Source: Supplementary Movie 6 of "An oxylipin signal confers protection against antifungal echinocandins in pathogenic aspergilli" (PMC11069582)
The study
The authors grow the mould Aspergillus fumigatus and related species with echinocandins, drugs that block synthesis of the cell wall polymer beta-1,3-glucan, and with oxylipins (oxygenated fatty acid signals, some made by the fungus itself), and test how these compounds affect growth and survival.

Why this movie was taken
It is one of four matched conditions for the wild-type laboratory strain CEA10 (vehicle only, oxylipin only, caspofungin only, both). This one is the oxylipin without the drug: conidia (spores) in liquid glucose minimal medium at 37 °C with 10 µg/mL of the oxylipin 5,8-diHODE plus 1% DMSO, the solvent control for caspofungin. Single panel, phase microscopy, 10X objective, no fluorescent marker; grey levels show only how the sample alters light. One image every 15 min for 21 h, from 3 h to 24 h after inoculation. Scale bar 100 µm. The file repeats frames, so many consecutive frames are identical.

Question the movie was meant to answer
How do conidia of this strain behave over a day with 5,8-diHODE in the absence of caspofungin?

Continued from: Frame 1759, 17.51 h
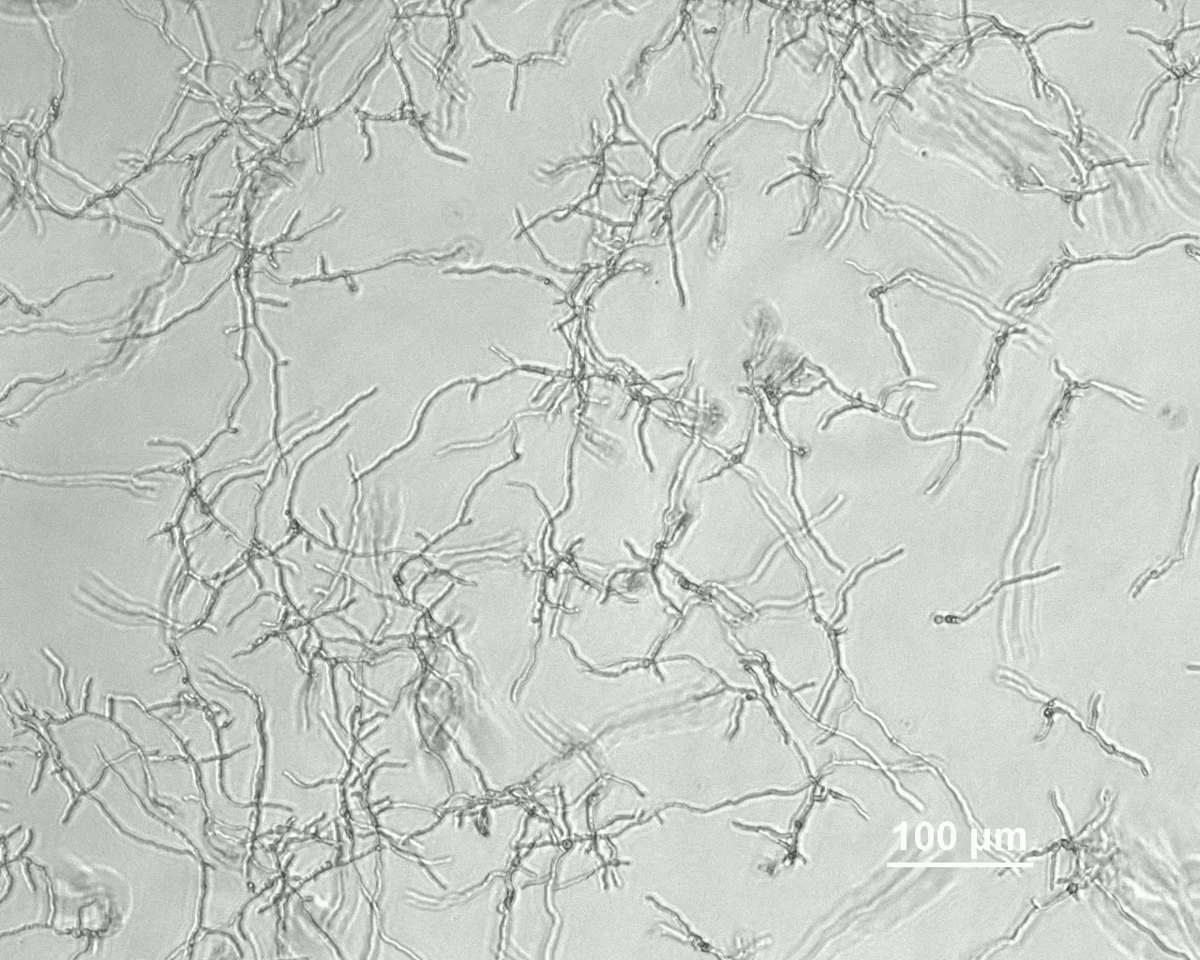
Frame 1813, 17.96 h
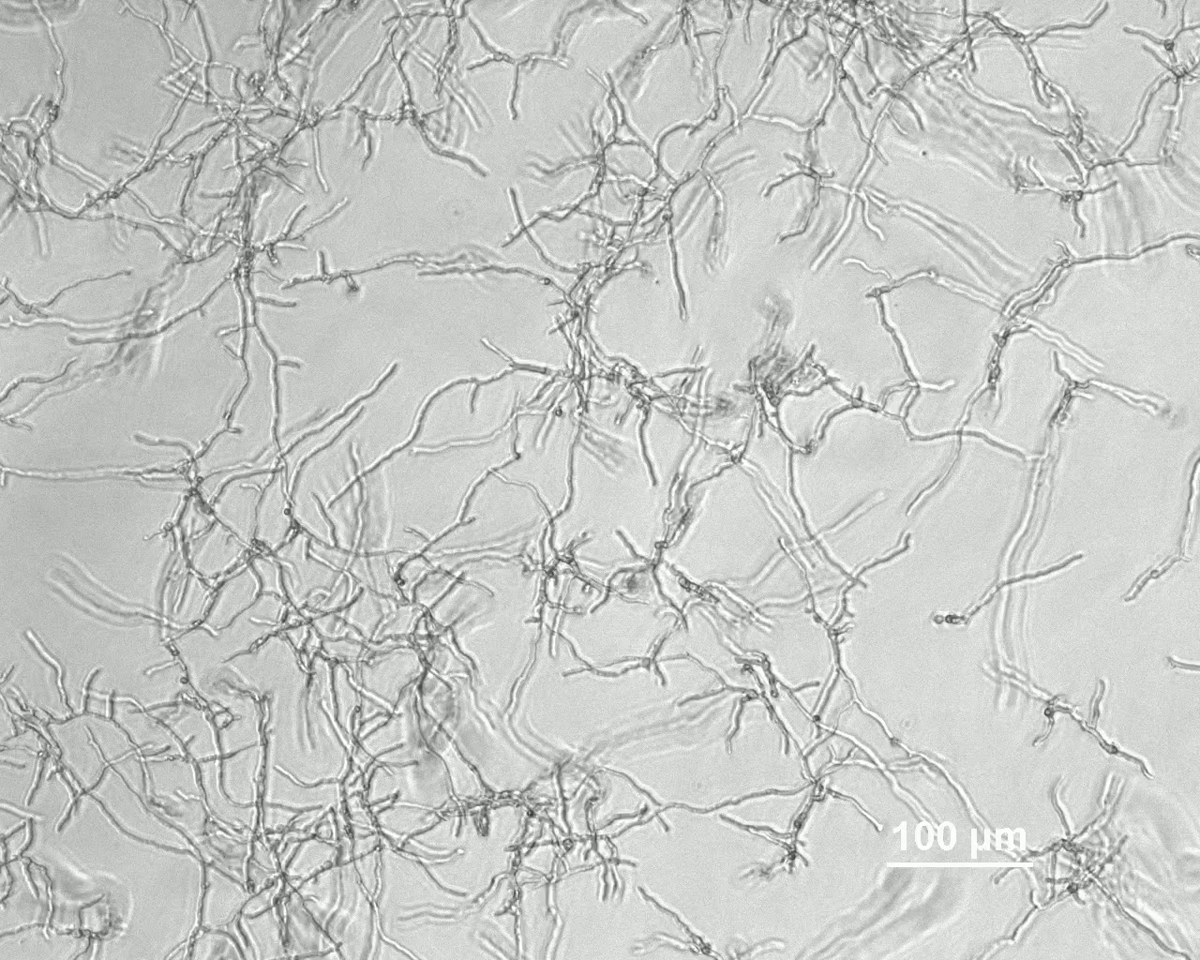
The mycelia are still in full tip extension, and the growing network now bridges gaps between neighbours. Clear leading tips gain about 15-25 µm in this half hour, matching or slightly exceeding the earlier pace, while shorter branches often add 10 µm or less. The germling that still shows its spore body gains about 15 µm without a clear branch, so branching still varies with age and position.

One curved central branch has grown back to meet a neighbouring hypha near a bend. It may be crossing above or below; fusion would require wall dissolution and cytoplasmic continuity, neither visible here.

Some changes are too fast for growth: long filaments appear or sharpen within one imaging step, and one arched free end swings straighter. Flexible hyphae are probably shifting in the liquid or through the focal plane. A nearby haze fades as filaments sharpen, further weakening the lysis reading. No tip visibly bursts, so growth with 5,8-diHODE remains robust.

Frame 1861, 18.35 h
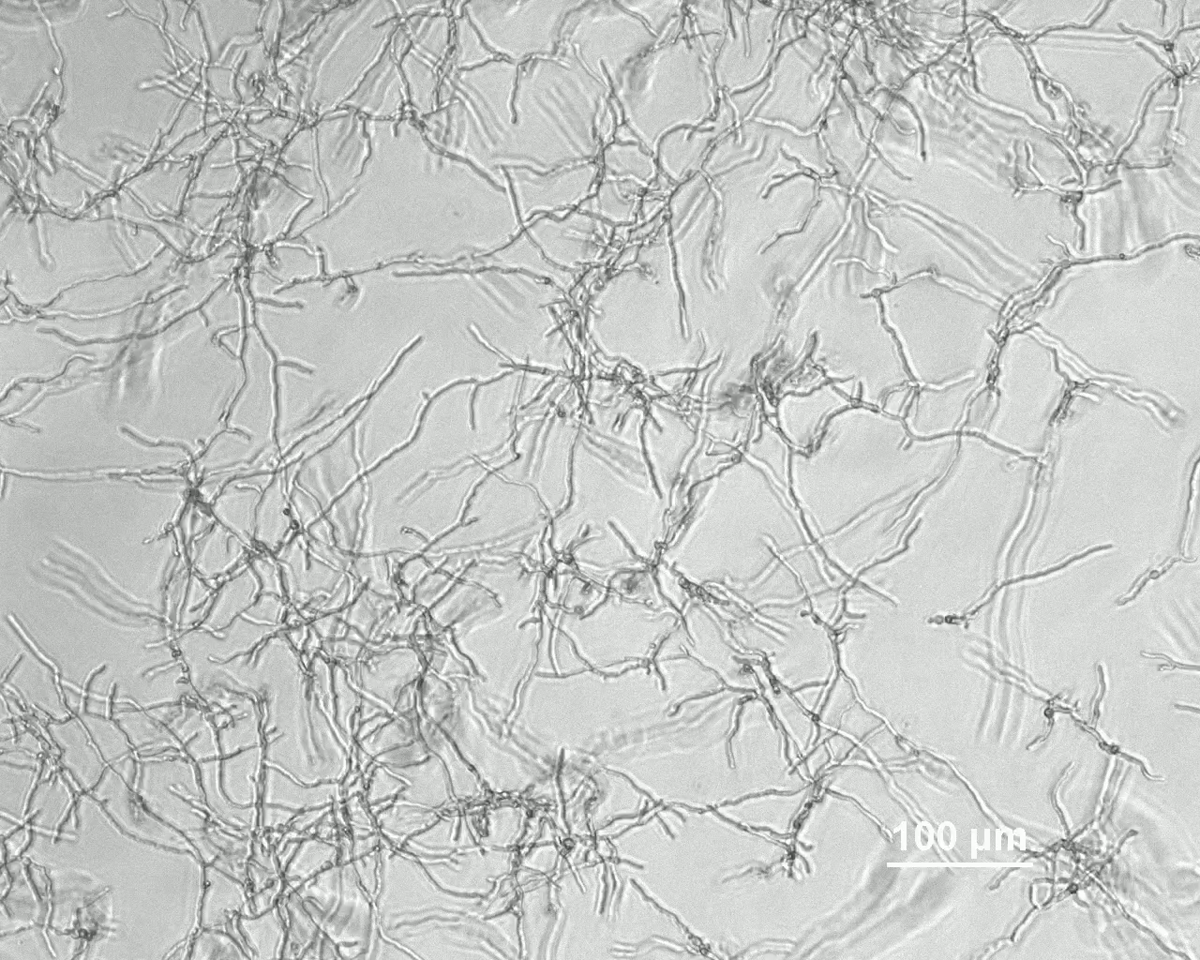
The mycelia are still in full tip growth, and the strongest leaders may be speeding up. The germling that still shows its spore body extends about 23 µm, more than in the preceding half hour, and another long leading hypha gains about 25 µm. Several other free tips add roughly 10-20 µm. Steady growth along an unchanged axis suggests that vesicle delivery and wall assembly remain well matched. The germling's long tube is still bare along most of its length, but it has begun to branch: a stub about 5 µm long emerges where the tube leaves the spore, and another short outgrowth appears on the spore's far side. New polarity sites thus open at its oldest end while the leading tip runs on undisturbed.

Colony gaps are filling as tips reach neighbours: one upper leader has advanced about 20 µm to meet or cross a hypha in its path, without evidence of fusion.

Much of the extra density appears abruptly in the last imaging step, when whole filaments sharpen or emerge. Shifting hyphae or a focus change probably account for this, so it should not be counted as new growth. No tip visibly bursts.

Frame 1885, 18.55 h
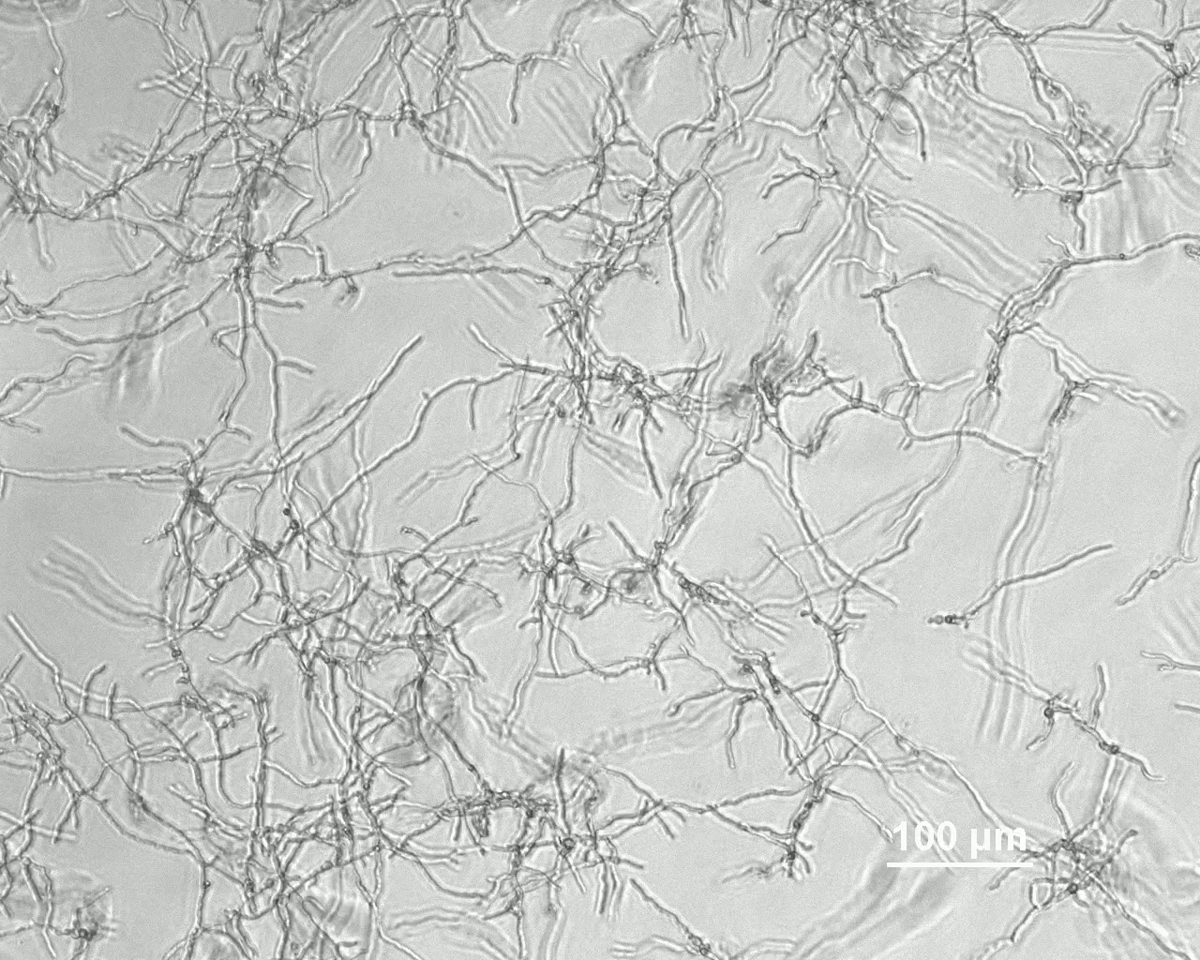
The mycelia show no measurable change over these 12 minutes: every tip I can follow, including that of the germling that still shows its spore body, stays in the same place, and even the drifting, out-of-focus filaments hold their exact outlines. This is almost certainly one stored image repeated, since new images come only every 15 minutes, and not a growth arrest. Hyphae extending at the recent 30-50 µm per hour should have gained about 6-10 µm, enough to see, and a real pause would not also freeze loose filaments in liquid.

The quicker tip growth suggested at 18.35 h is not produced by the sampling, because that interval and the one before it each held two new images. This interval itself adds no evidence about 5,8-diHODE's effect on extension, branching or survival.

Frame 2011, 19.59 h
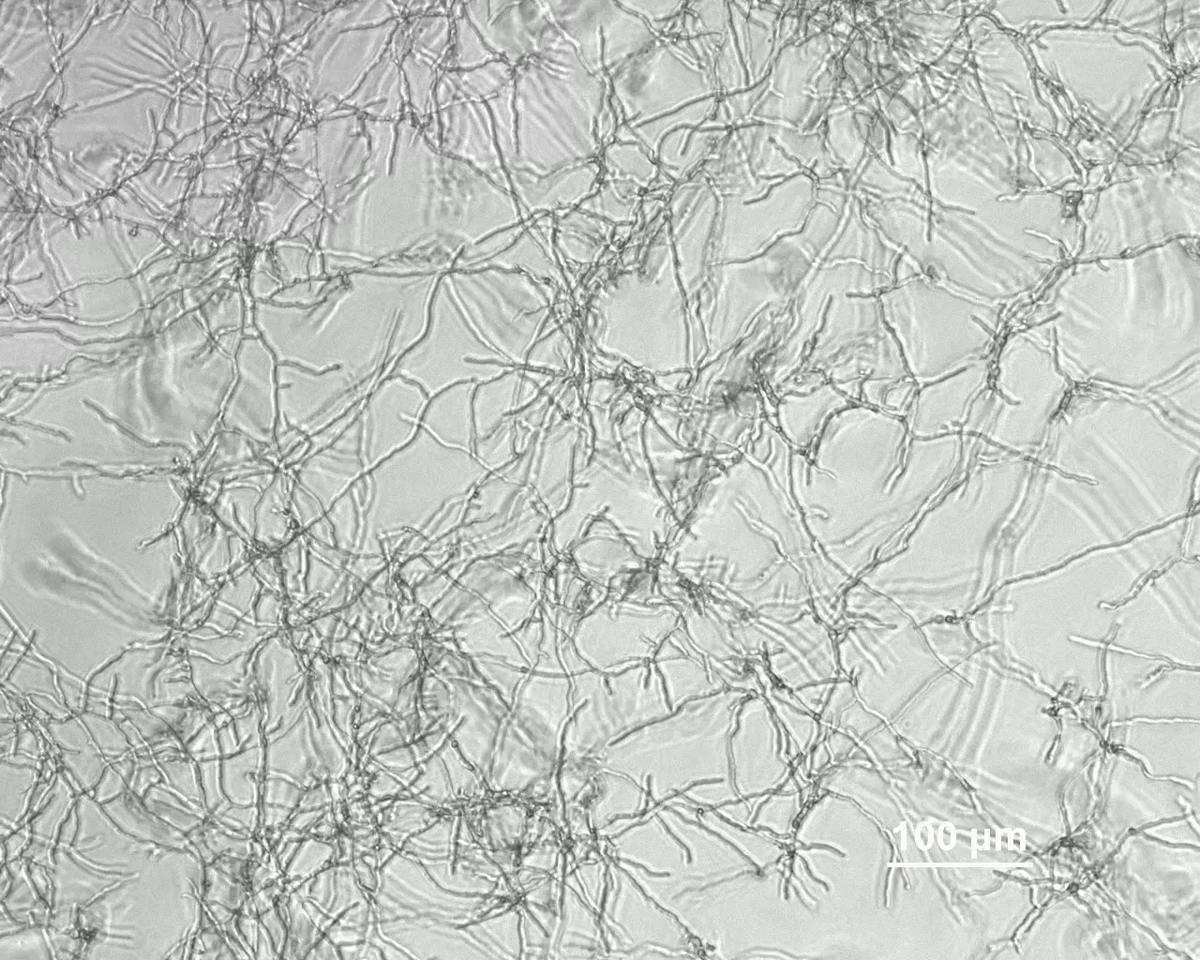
The mycelia are still extending and thickening into a network, and the fastest hyphae are now running across open ground. The germling that shows its spore body has grown by roughly 65 µm to the edge of view over five imaging steps, or about 50 µm per hour, so it holds the quicker pace of 18.35 h. Below it, two thin hyphae enter the clearing from neighbouring colonies and add about 15-25 µm per step, near 60-90 µm per hour, until their tips meet and cross. Other leaders gained about 35-55 µm in all.

The germling is no longer unbranched. The side branch at the base of its long hypha has lengthened to roughly 20 µm, and the outgrowth on the far side of the spore also persists, while the hypha beyond stays bare. Its leading apex probably still takes most of the vesicles.

Elsewhere, side branches have lengthened into tufts and arching arms, most densely within the older colonies, so many now probably act as established tips. One curved leader advanced about 55 µm and reached a long neighbouring hypha; whether it fused or crossed is unresolved.

Hazy bundles are spreading gradually in the densest areas, probably as hyphae grow above the focal plane. No tip visibly bursts or stalls, so growth stays robust in 5,8-diHODE.

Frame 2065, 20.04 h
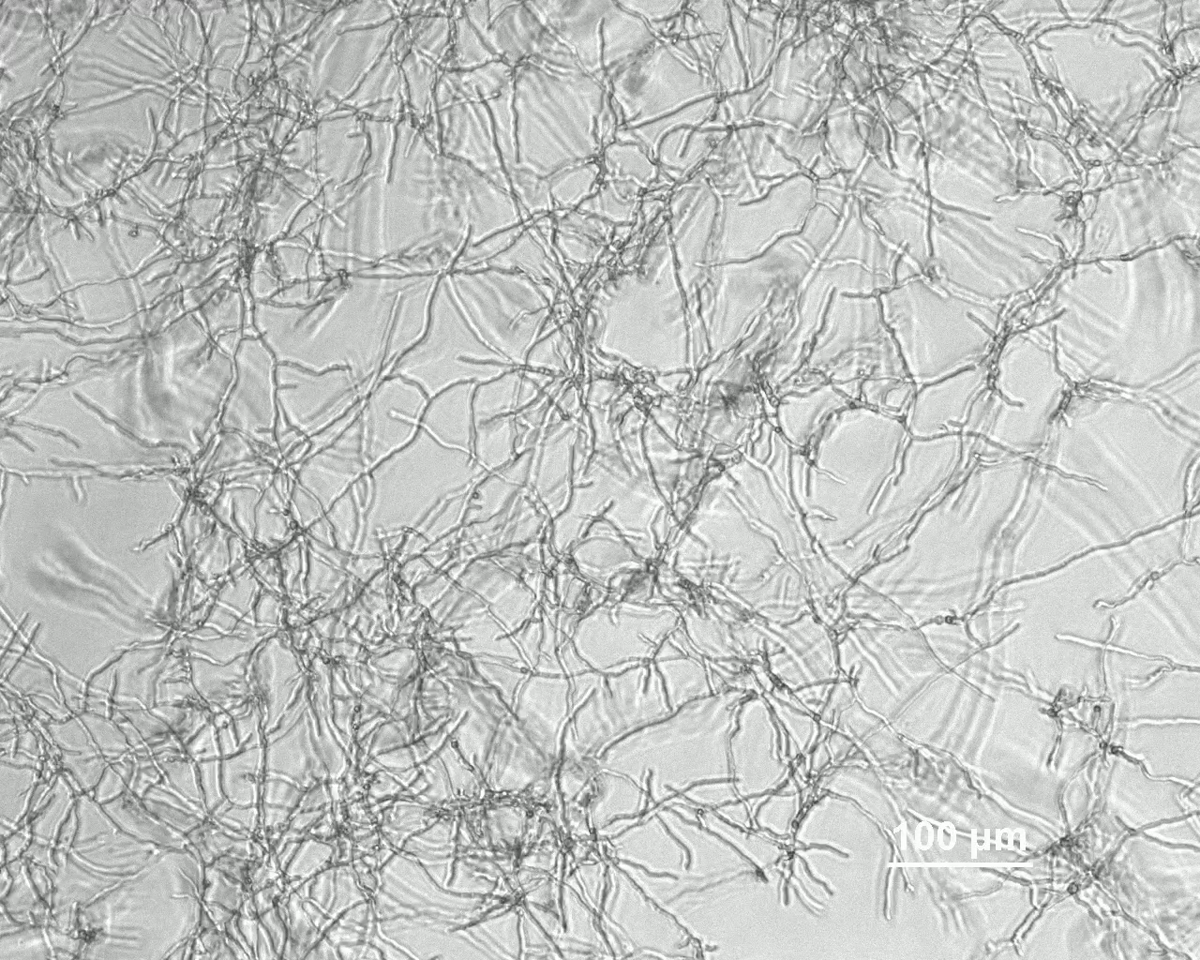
The mycelia are still extending at their tips and adding filament to the remaining gaps, with no sign of slowing. All visible change comes in a single imaging step at about 19.85 h. Followable tips gain roughly 8-20 µm in it, or about 30-80 µm per hour if the step is the usual 15 min.

In the open area below the germling's spore body, the two thin hyphae that met by 19.59 h now form a longer, sharp X. Both continue straight past the intersection, which favours passing at different depths over fusion. Each adds about 17-20 µm, close to its gain in earlier steps and along the same axis, so this is tip growth near 70-80 µm per hour and not just a filament coming into focus.

Near a neighbouring colony, an upright filament vanishes in the same step while the hyphae around it stay intact. It probably swung or left the focal plane, since a growing hypha does not retract and nothing shows it lysing. Growth with 5,8-diHODE alone therefore remains robust.

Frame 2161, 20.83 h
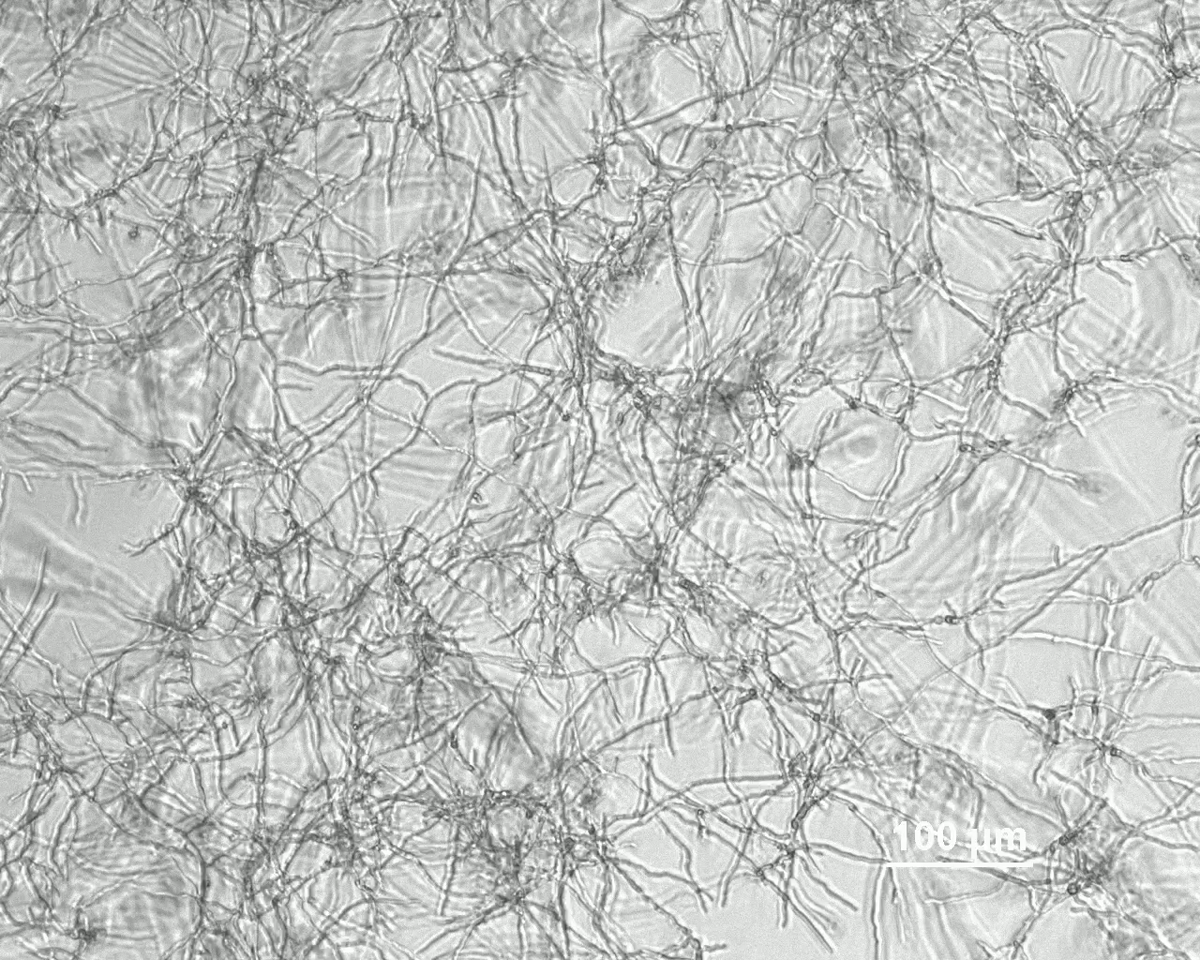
The mycelia are still filling their remaining space, by tip growth in the focal plane and increasingly by layering above or below it. Growth is uneven among tips. The two thin hyphae that form the X keep running fast: one adds more than 50 µm in three imaging steps, about 70-80 µm per hour, and the other gains about 35 µm in two steps before reaching a neighbouring hub. They have open space ahead and probably well-supplied apices. Free tips fanning into the clear area near the scale bar and one bordering the open gap at the left gain only about 20-30 µm over the hour or so that these images span.

Another long leader makes little net advance and its end becomes hazy. It probably tilted out of focus, since nothing shows a burst, although a local slowdown is possible. Haze spreads through the dense centres, and a soft oval appears inside a ring of sharp hyphae, probably an out-of-focus filament or loop.

Some short branches and small hubs shift abruptly, so part of the network is being displaced, perhaps by neighbouring growth or fluid movement. No general arrest or lysis is visible with 5,8-diHODE.

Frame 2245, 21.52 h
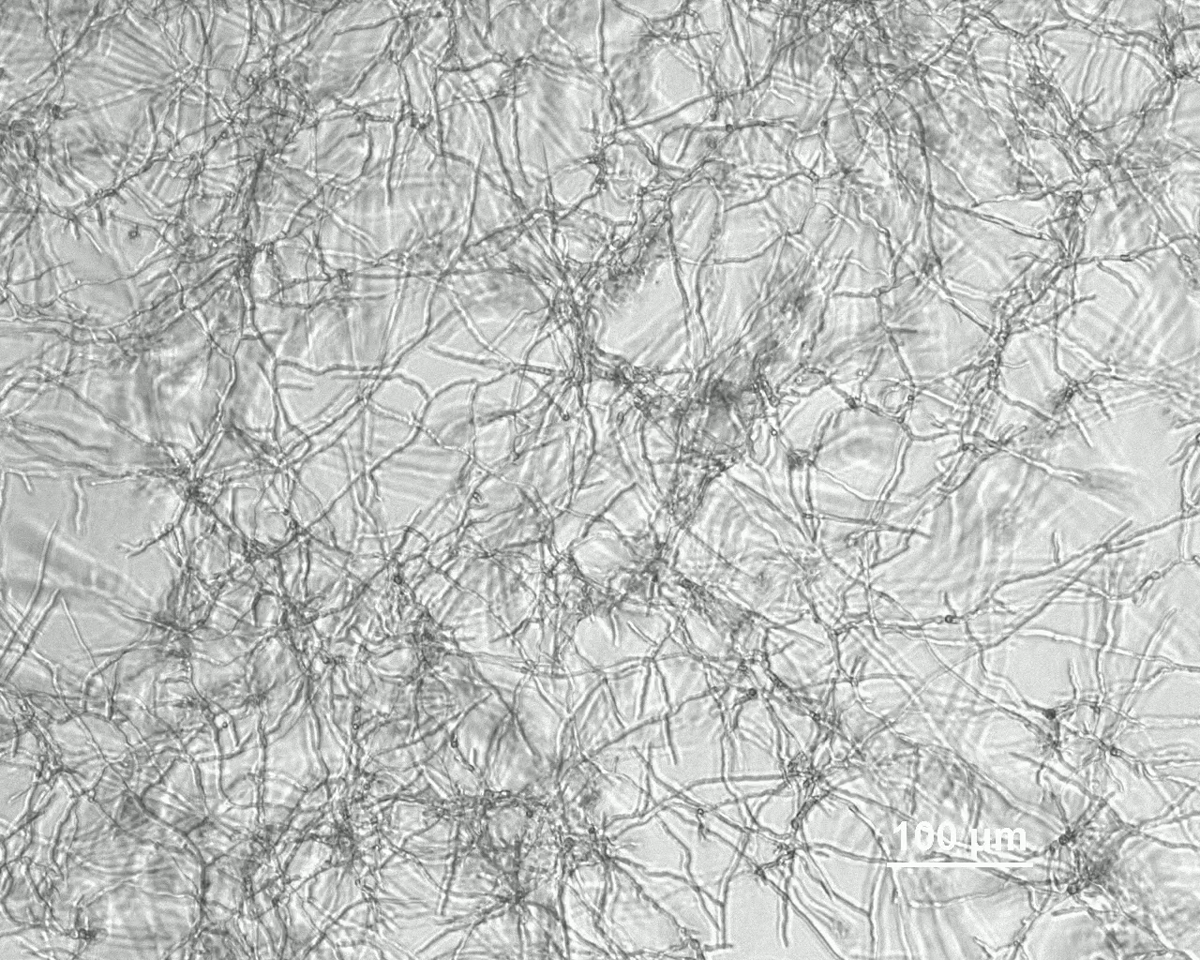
The mycelia are still extending, but growth in the focal plane is now uneven: some leading tips keep advancing while many short side branches barely move. The long leader whose end became hazy at 20.83 h helps here, because its blurred end moves roughly 20 µm farther into open space along the same axis. That supports a living tip growing out of focus and weakens both the lysis and local-slowdown readings. A free tip bordering the left-hand gap also gains about 20 µm, whereas shorter branches beside it and in the lower centre add only a few micrometres. Those branches are probably receiving fewer vesicles than the leaders; local nutrient or oxygen limitation is possible but cannot be tested here.

Haze deepens over the central tangle while the sharp hyphae beneath persist, as expected if the mat is thickening vertically. No tip visibly bursts, so 5,8-diHODE alone still permits growth.

